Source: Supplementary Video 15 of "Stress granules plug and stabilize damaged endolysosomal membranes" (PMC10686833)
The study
The authors damage endolysosomal membranes in human cells with chemicals, crystals or Mycobacterium tuberculosis, and ask what stress granules (protein-RNA condensates in the cytoplasm) do in this setting. They also use artificial vesicles and simulations.

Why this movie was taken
It is an example of the LysoTracker leakage/recovery assay in human U2OS cells. Left panel: wild type (WT). Right panel: G3BP DKO, lacking G3BP1 and G3BP2, proteins needed to form stress granules. LysoTracker, a dye that accumulates in acidic lysosomes, is shown in inverted grey, so darker means more signal; it reports lysosomal integrity. LLOMe is a compound that damages lysosomal membranes. Labels give the stage: pre-LLOMe (one frame), LLOMe (2 min after addition), then a time lapse after LLOMe is washed out, with minutes since washout printed (last frame +9'). The methods give 1 min between images. Any circles are the authors' annotations. Scale bar probably 10 µm, from the related figure; exact LLOMe dose for this movie not certain (1 or 2 mM).

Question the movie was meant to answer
How does the LysoTracker signal behave before, during and after LLOMe in cells with and without G3BP1/2?

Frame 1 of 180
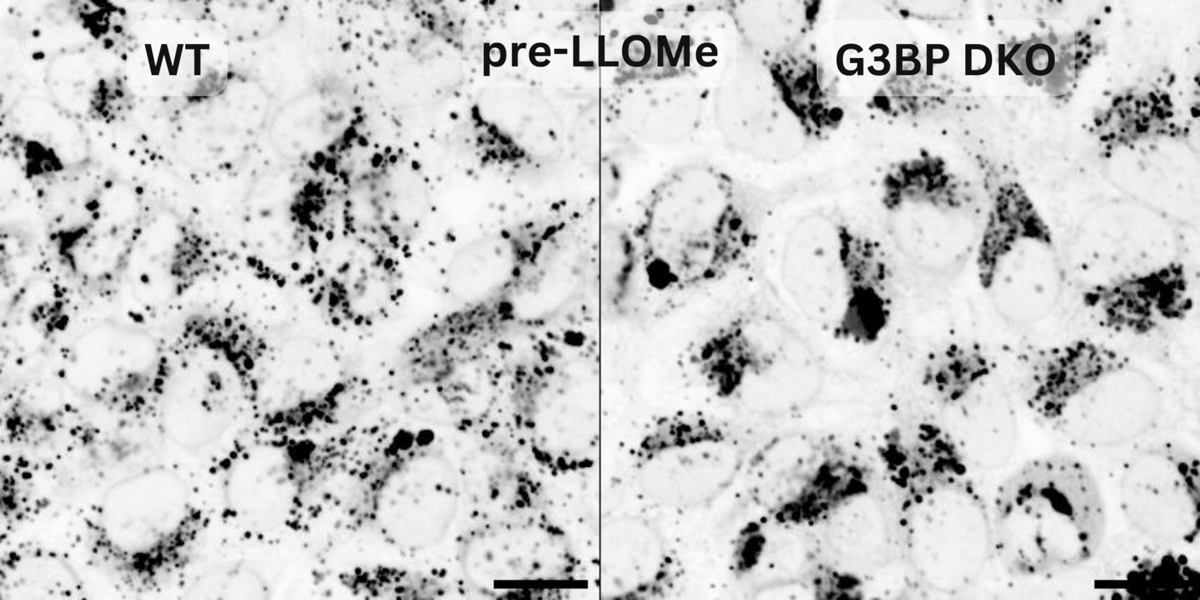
In both genotypes the endolysosomes are intact enough to hold acid before the challenge: LysoTracker fills many discrete puncta in every part of the field, while nuclei stay as pale ovals and the cytoplasm is nearly empty of dye. The V-ATPase pumps protons into these organelles, and LysoTracker, a weak base, crosses the membrane, becomes protonated and is trapped. The signal therefore depends on both pumping and a sealed membrane.

In the wild-type cells, puncta gather beside nuclei but many are also scattered toward the periphery. In the G3BP DKO cells they sit more often in dense juxtanuclear caps, probably around the microtubule-organizing centre, though one field cannot show that G3BP loss causes this. The largest, darkest bodies may be enlarged lysosomes or unresolved clusters. Baseline acidification evidently does not require G3BP1/2, although saturated puncta prevent a fine comparison of pH.

LLOMe will test the membrane. From other work, cathepsin C inside lysosomes converts it into membrane-disrupting polymers, so protons and dye should leak out. After washout, cells can reseal the membranes, for example with ESCRT, and reacidify them. The comparison asks whether cells unable to build G3BP-dependent stress granules lose more signal or recover it less well; the granules themselves are not labelled here.

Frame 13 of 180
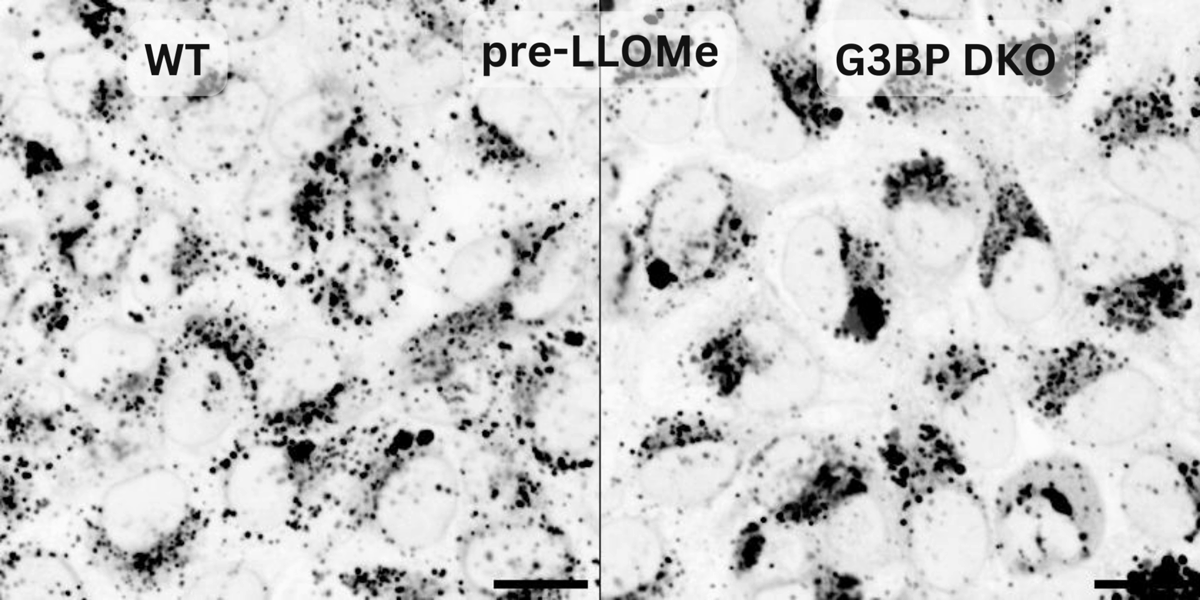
The cells show no change here: every lysosome in both genotypes keeps its place and its LysoTracker load, because this is the single pre-LLOMe image held on screen rather than new time in the cells. In live U2OS cells lysosomes jostle and run along microtubules within seconds, so the perfect stillness of even the smallest peripheral puncta says nothing about lysosome motility, and it cannot be read as evidence that acidification is stable over time.

What stands is the baseline: wild-type and G3BP DKO cells both begin with abundant acidic endolysosomes. One DKO cell also differs from its neighbours, with dye diffuse through its cytoplasm around a few puncta and a dense body. It may be stressed or rounding up, or simply retain more dye outside lysosomes, so diffuse signal in that cell should not later be taken as LLOMe-induced leakage.

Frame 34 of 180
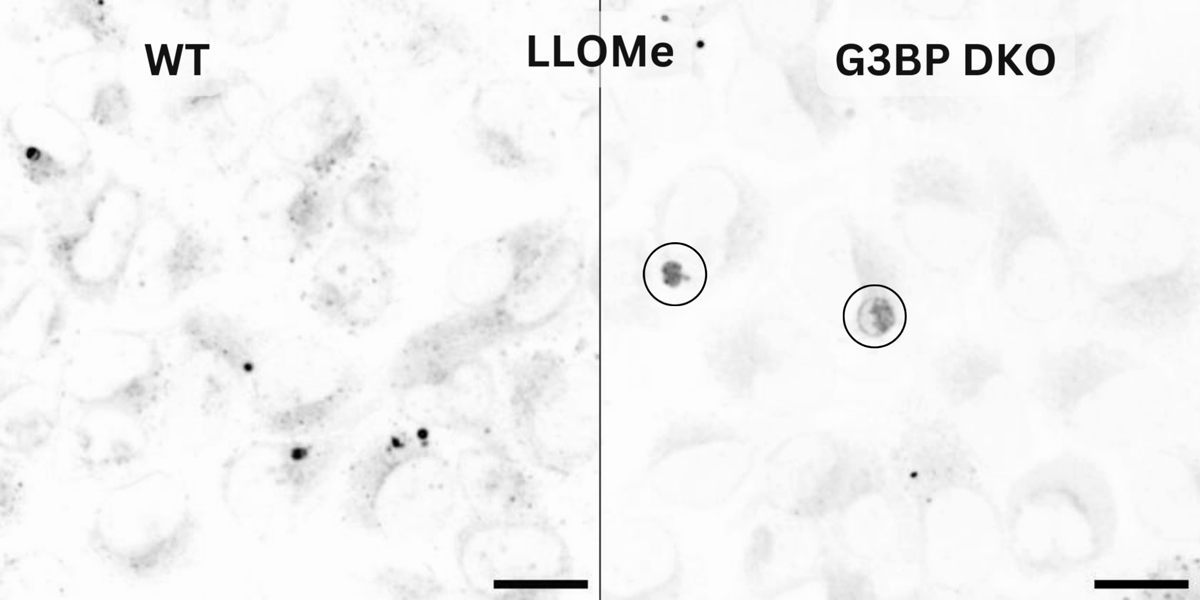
Within 2 minutes of LLOMe, lysosomes in both genotypes have lost most of their trapped acid and dye. Nearly all LysoTracker puncta are gone while nuclei stay in place, so this is neither cell loss nor a shift of field. Membranes made leaky by LLOMe would let protons escape faster than the V-ATPase can replace them; LysoTracker then loses its trap and dilutes away, leaving only faint haze where the lysosome clusters were. In other cells this loss takes about a minute [PMC7224388]. Bleaching is unlikely, since a few bodies remain dark.

The wild-type cells keep those few bodies plus many weak puncta; the DKO cells keep almost none, with one clearly dark perinuclear punctum. This hints at more complete leakage without G3BP1/2, but one field and saturated baselines limit the claim. Survivors may be less damaged or poor in cathepsin C. The two circled DKO bodies match large dark masses present before LLOMe, now paler and granular. They are LysoTracker-positive structures that still hold part of their dye, perhaps enlarged compartments or lysosome clusters; their identity is not shown.

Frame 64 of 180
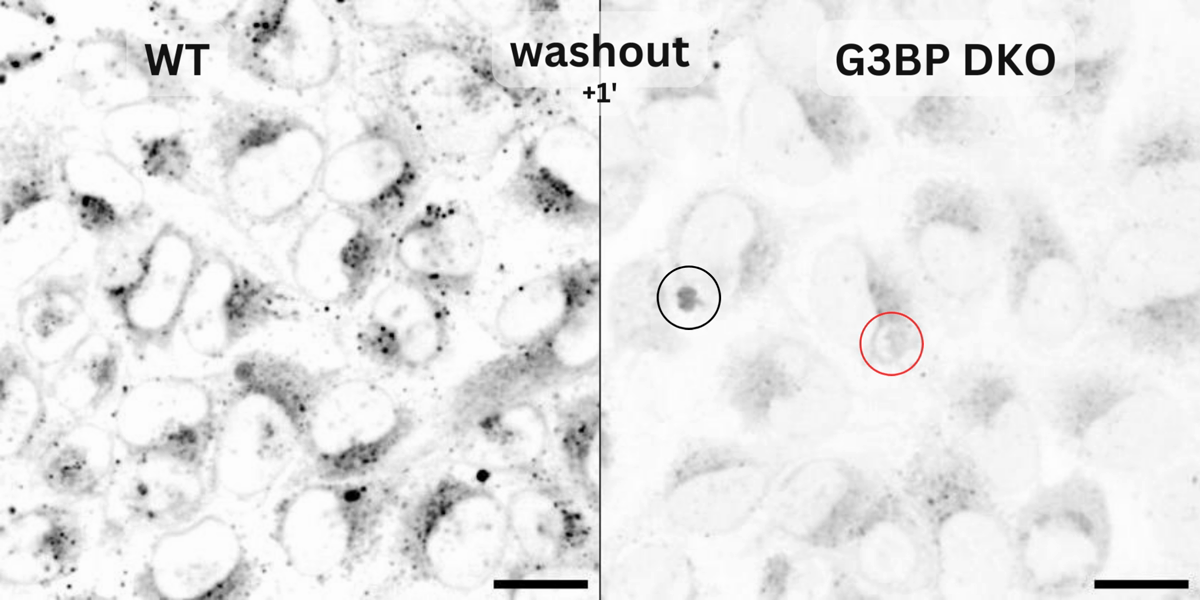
Within a minute of washout, wild-type lysosomes are already holding acid again. LysoTracker returns as many dark puncta, mostly in clusters beside nuclei with fewer scattered outward, in the same cells that were nearly empty in LLOMe. Retaining dye requires a membrane sealed enough for V-ATPase pumping to outrun the leak, so at least part of this pool has probably been patched or resealed. Such speed fits reuse of existing lysosomes rather than new biogenesis.

G3BP DKO cells lag sharply: their juxtanuclear haze deepens but stays pale, showing that dye reaches the cells, and only weak puncta emerge. Without G3BP1/2, holes may stay open longer, perhaps because no condensate stabilizes them, or these lysosomes were simply more heavily damaged, as their emptier state in LLOMe suggests. This early difference cannot separate the two.

The few DKO structures that still held dye in LLOMe now lose some of it. One circled body has almost faded and is now circled in red, the other persists but is paler, and the single dark punctum turns grey. That fits leakage continuing after LLOMe is removed, although a focus change between the two images could contribute.

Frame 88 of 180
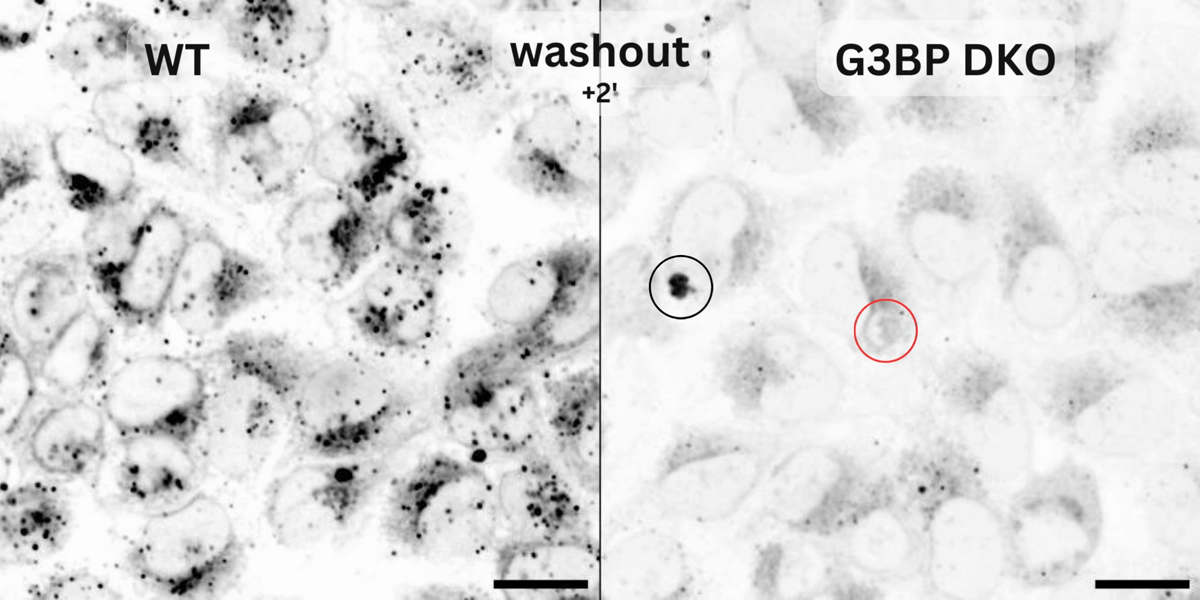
Wild-type lysosomes keep refilling with acid from +1' to +2'. Clusters already visible beside the nuclei darken and resolve into larger, denser puncta, and more puncta appear toward the periphery. Rising dye in the same clusters suggests that V-ATPase pumping increasingly exceeds the residual leak as more membranes seal. Some puncta now overlie nuclei, so a slight focus shift may inflate their number. Recovery is uneven: one cell remains mostly hazy with small puncta, perhaps because its lysosomes were more heavily damaged.

Most G3BP DKO cells barely advance. Their juxtanuclear haze persists with only sparse, faint puncta, although a few darker ones emerge in one cell. The darkest of these lies where that cell's only dark punctum lay in LLOMe, so it is probably a survivor coming back rather than a newly recovered lysosome. The other lysosomes probably still leak too fast to hold a steep pH gradient.

The black-circled DKO body, paler at +1', now darkens at +1'30" and again at +2', until it is darker than in LLOMe. It is probably regaining dye, and so can still acidify, though the DKO field also sharpens slightly. The red-circled body stays pale, so regaining acid without G3BP1/2 seems possible but rare here.

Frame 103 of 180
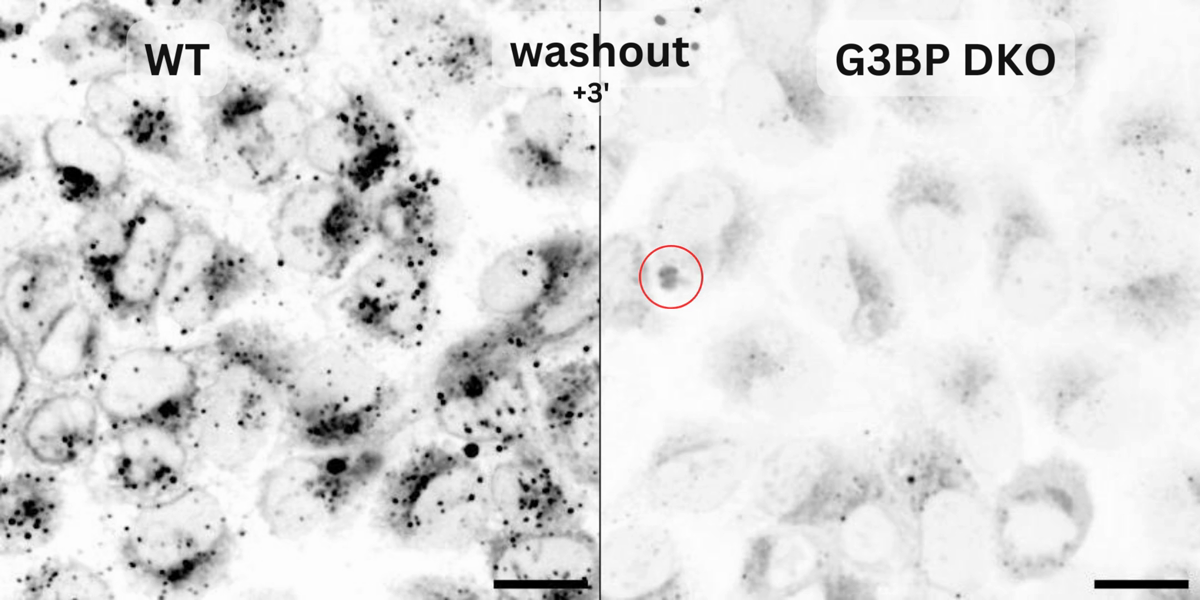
Wild-type lysosomes now mostly hold the acid they have regained rather than adding much more. The same juxtanuclear clusters, large bodies and scattered puncta stay dark from +2' to +3', with only small rearrangements. The fast refilling phase has slowed, probably because pumping again outpaces leak in most repaired lysosomes. The elongated, hazy wild-type cell still shows diffuse dye around its puncta, so recovery there remains incomplete.

In G3BP DKO cells, dye retention is not merely slow but can also be unstable. The black-circled body, darkest at +2', has already lost some dye by +2'30" and is pale grey by +3', when it is circled in red. Its acid gain was therefore transient. Its membrane may have been weakly sealed and reopened; the whole DKO field also looks softer and paler at +3', so a focus change may exaggerate that last step. Elsewhere the haze persists or pales slightly, and the few emerging puncta do not multiply, consistent with continuing leak without G3BP1/2.

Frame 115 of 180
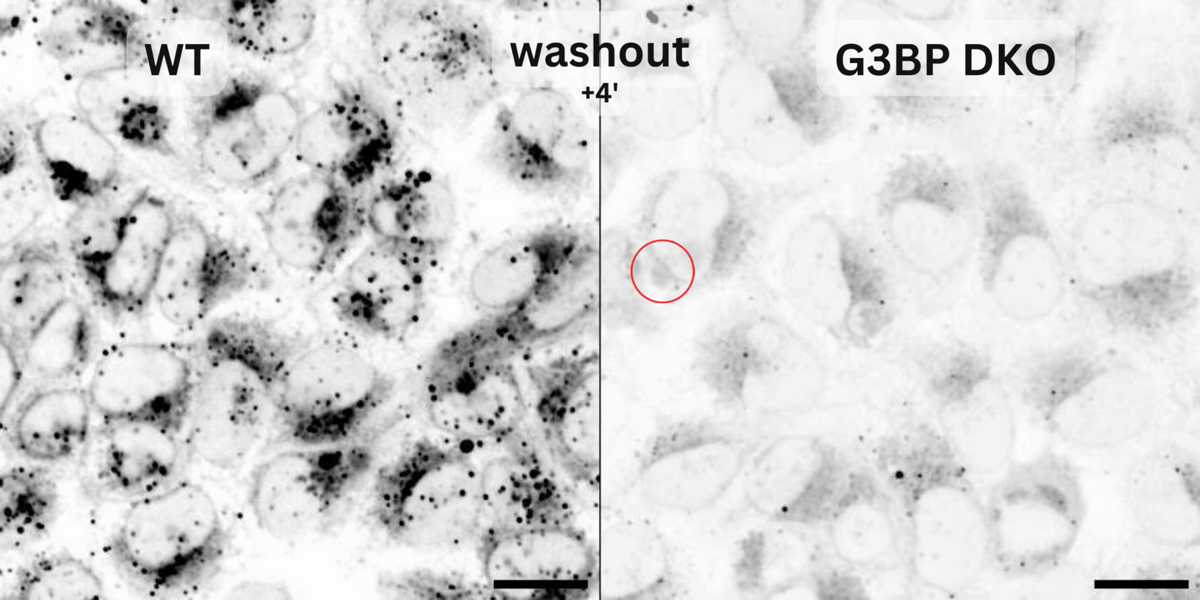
Wild-type lysosomes are holding the acid they regained. From +3' to +4' the juxtanuclear clusters and large bodies stay dark and move only slightly, so pumping still outpaces leak in the repaired pool. By +4' the whole field is somewhat darker with more distinct puncta, and the elongated hazy cell shows more of them within its diffuse dye, suggesting some further refilling. Nuclear rims sharpen in both genotypes, so a focus shift probably contributes to that gain and to the loss of some puncta lying over nuclei.

G3BP DKO cells still do not refill most of their lysosomes. Their perinuclear haze becomes slightly stronger and more granular, so dye is available, but probably in compartments too leaky or weakly acidic to concentrate it. Two small puncta low in the field are now dark. The larger was already dark at +2' and is probably the one that held dye in LLOMe; only the smaller, at the edge of a nucleus, newly stands out, by +3'30". Isolated organelles can therefore hold acid without G3BP1/2, but survival of LLOMe is a likelier source than repair for at least one. The red-circled body keeps fading to a faint patch even as its neighbours sharpen, which favours continued acid loss, though that body alone could be drifting out of focus.

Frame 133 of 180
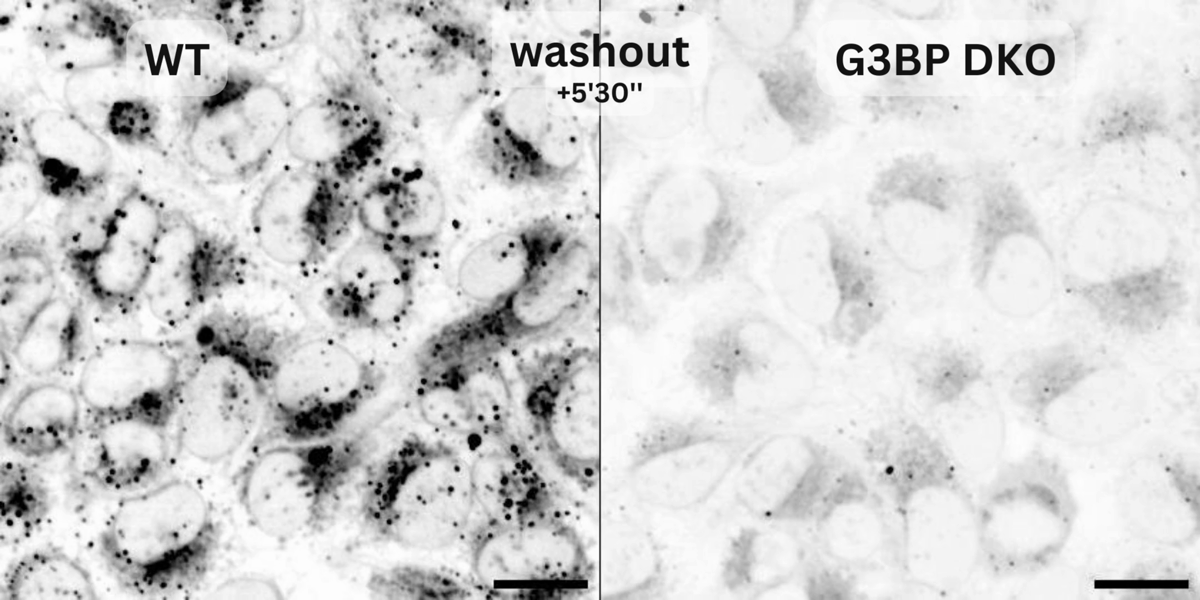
Wild-type lysosomes hold their regained acid for another 90 seconds, with few late additions. The juxtanuclear clusters stay dark, while large bodies and the string of puncta over one nucleus shift and regroup without losing dye, as expected of sealed organelles that still move. One large body at the edge of a hazy perinuclear cluster goes from a grey patch with a darker centre at +4' to much darker at +4'30", eases slightly at +5', then is large and dense by +5'30". It may be a late-sealing compartment refilling, though it could also be moving into focus. The elongated wild-type cell keeps its diffuse dye, so recovery there remains incomplete.

G3BP DKO lysosomes do not catch up: their haze stays granular with only sparse, faint puncta. The formerly circled body leaves only a faint patch and does not regain dye. The two small dark puncta both pale at +4'30", together with the haze and nuclear rims of their neighbours, and both are dark again at +5'; this is a brief focus change rather than acid lost and regained, so rare DKO organelles probably do retain acid. The widespread failure therefore looks sustained rather than a delay of a minute or two, although it does not separate poorer repair from heavier initial damage.

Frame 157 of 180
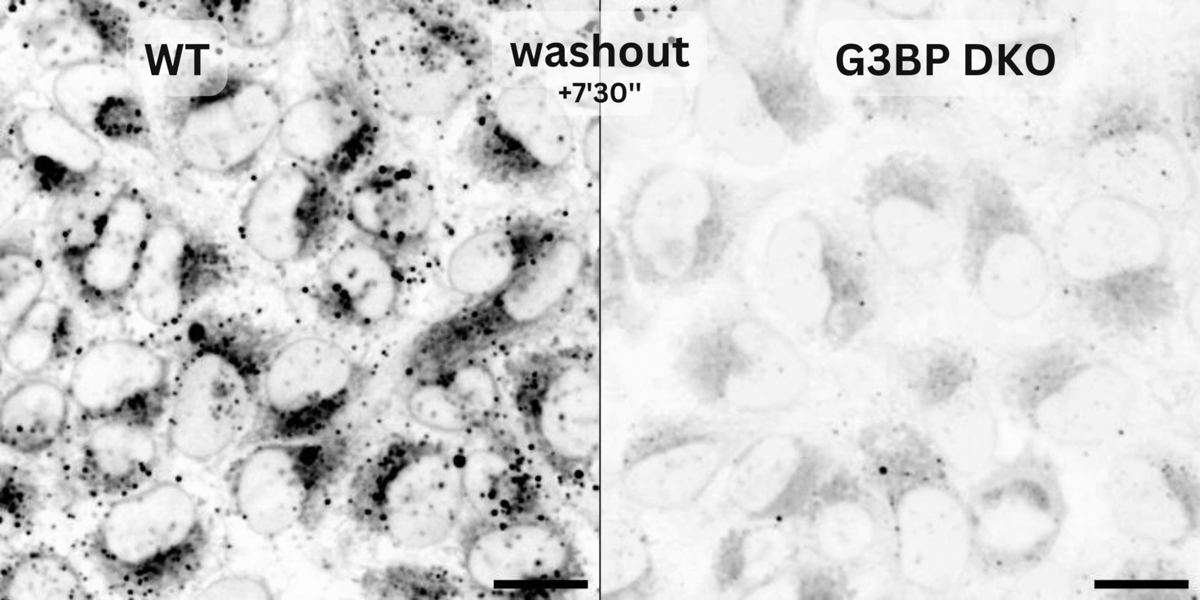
Wild-type lysosomes sustain their recovery: for two more minutes the juxtanuclear clusters and large bodies stay densely loaded with LysoTracker while individual puncta jostle and regroup. Stable loading during movement suggests a near steady state, with V-ATPase pumping balancing a small residual leak across mostly resealed membranes. The elongated hazy cell still holds diffuse dye around small puncta, so its recovery has stalled short of its neighbours'.

The large body I suggested might be a late-sealing compartment pales at +6'30", keeping its outline around a smaller dark centre, and is dense again by +7', while nearby clusters also soften briefly. Movement through focus explains that dip; because the body at its palest still stands out more than at +4', some late refilling remains possible.

G3BP DKO lysosomes still fail to rebuild a strong acid store. Their perinuclear haze neither clears nor condenses into dark puncta. Faint specks over nuclei probably reflect focus, and a few small puncta elsewhere darken without adding up to a general rise. The same two puncta stay dark, the smaller apparently moving away along its nuclear edge and back, so occasional organelles can hold acid without G3BP1/2, but they do not herald a general recovery.

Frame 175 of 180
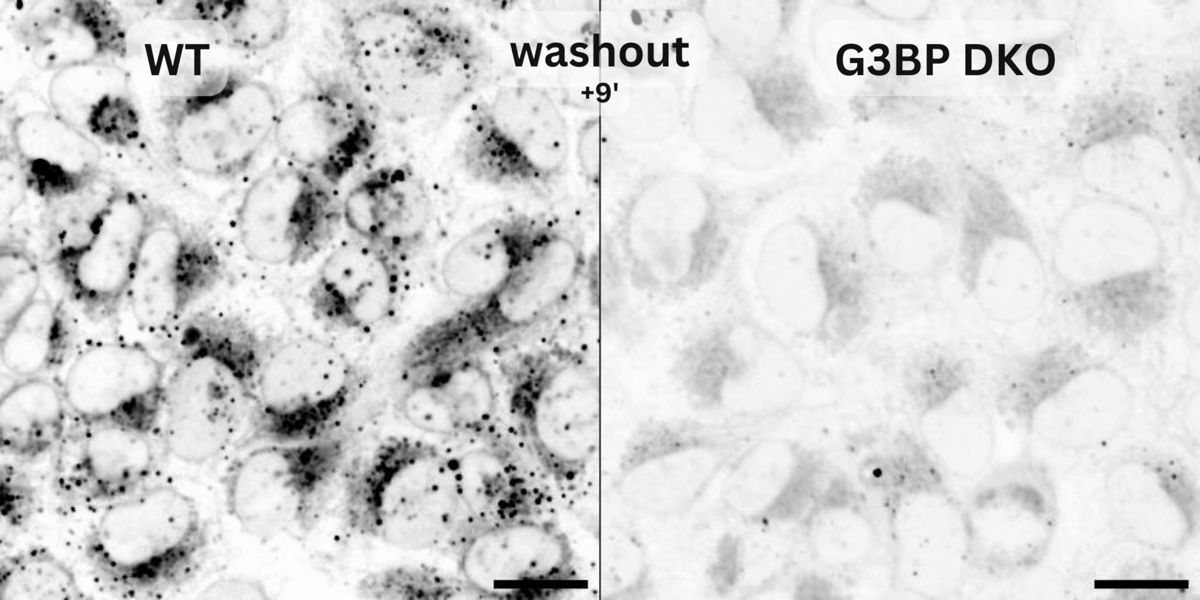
Wild-type lysosomes end the recording still acidic: through +9' the juxtanuclear clusters stay densely loaded, while dark puncta regroup, including a string that lines up along one nuclear rim. Strongly loaded puncta now number roughly four-fifths of those before LLOMe. Retained dye during movement supports a steady state in which V-ATPase pumping matches the residual leak. The elongated cell keeps its diffuse dye around small puncta, so recovery remains uneven. Some large bodies soften, probably by moving out of focus.

G3BP DKO lysosomes remain largely unable to concentrate dye; their perinuclear haze persists without condensing into dark puncta, and strongly loaded puncta number only about one-twentieth of those before LLOMe. Of the two puncta I described as stably dark, the larger still is; the smaller pales by +8'30" and partly darkens again by +9', more like movement through focus than lasting loss of acid.

Since DKO lysosomes were well loaded before LLOMe, they probably fail at regaining membrane integrity rather than at acidification itself. G3BP1/2 therefore appear to support recovery, probably by stabilizing damaged membranes, but this movie cannot exclude heavier initial injury or impaired pumping after damage.

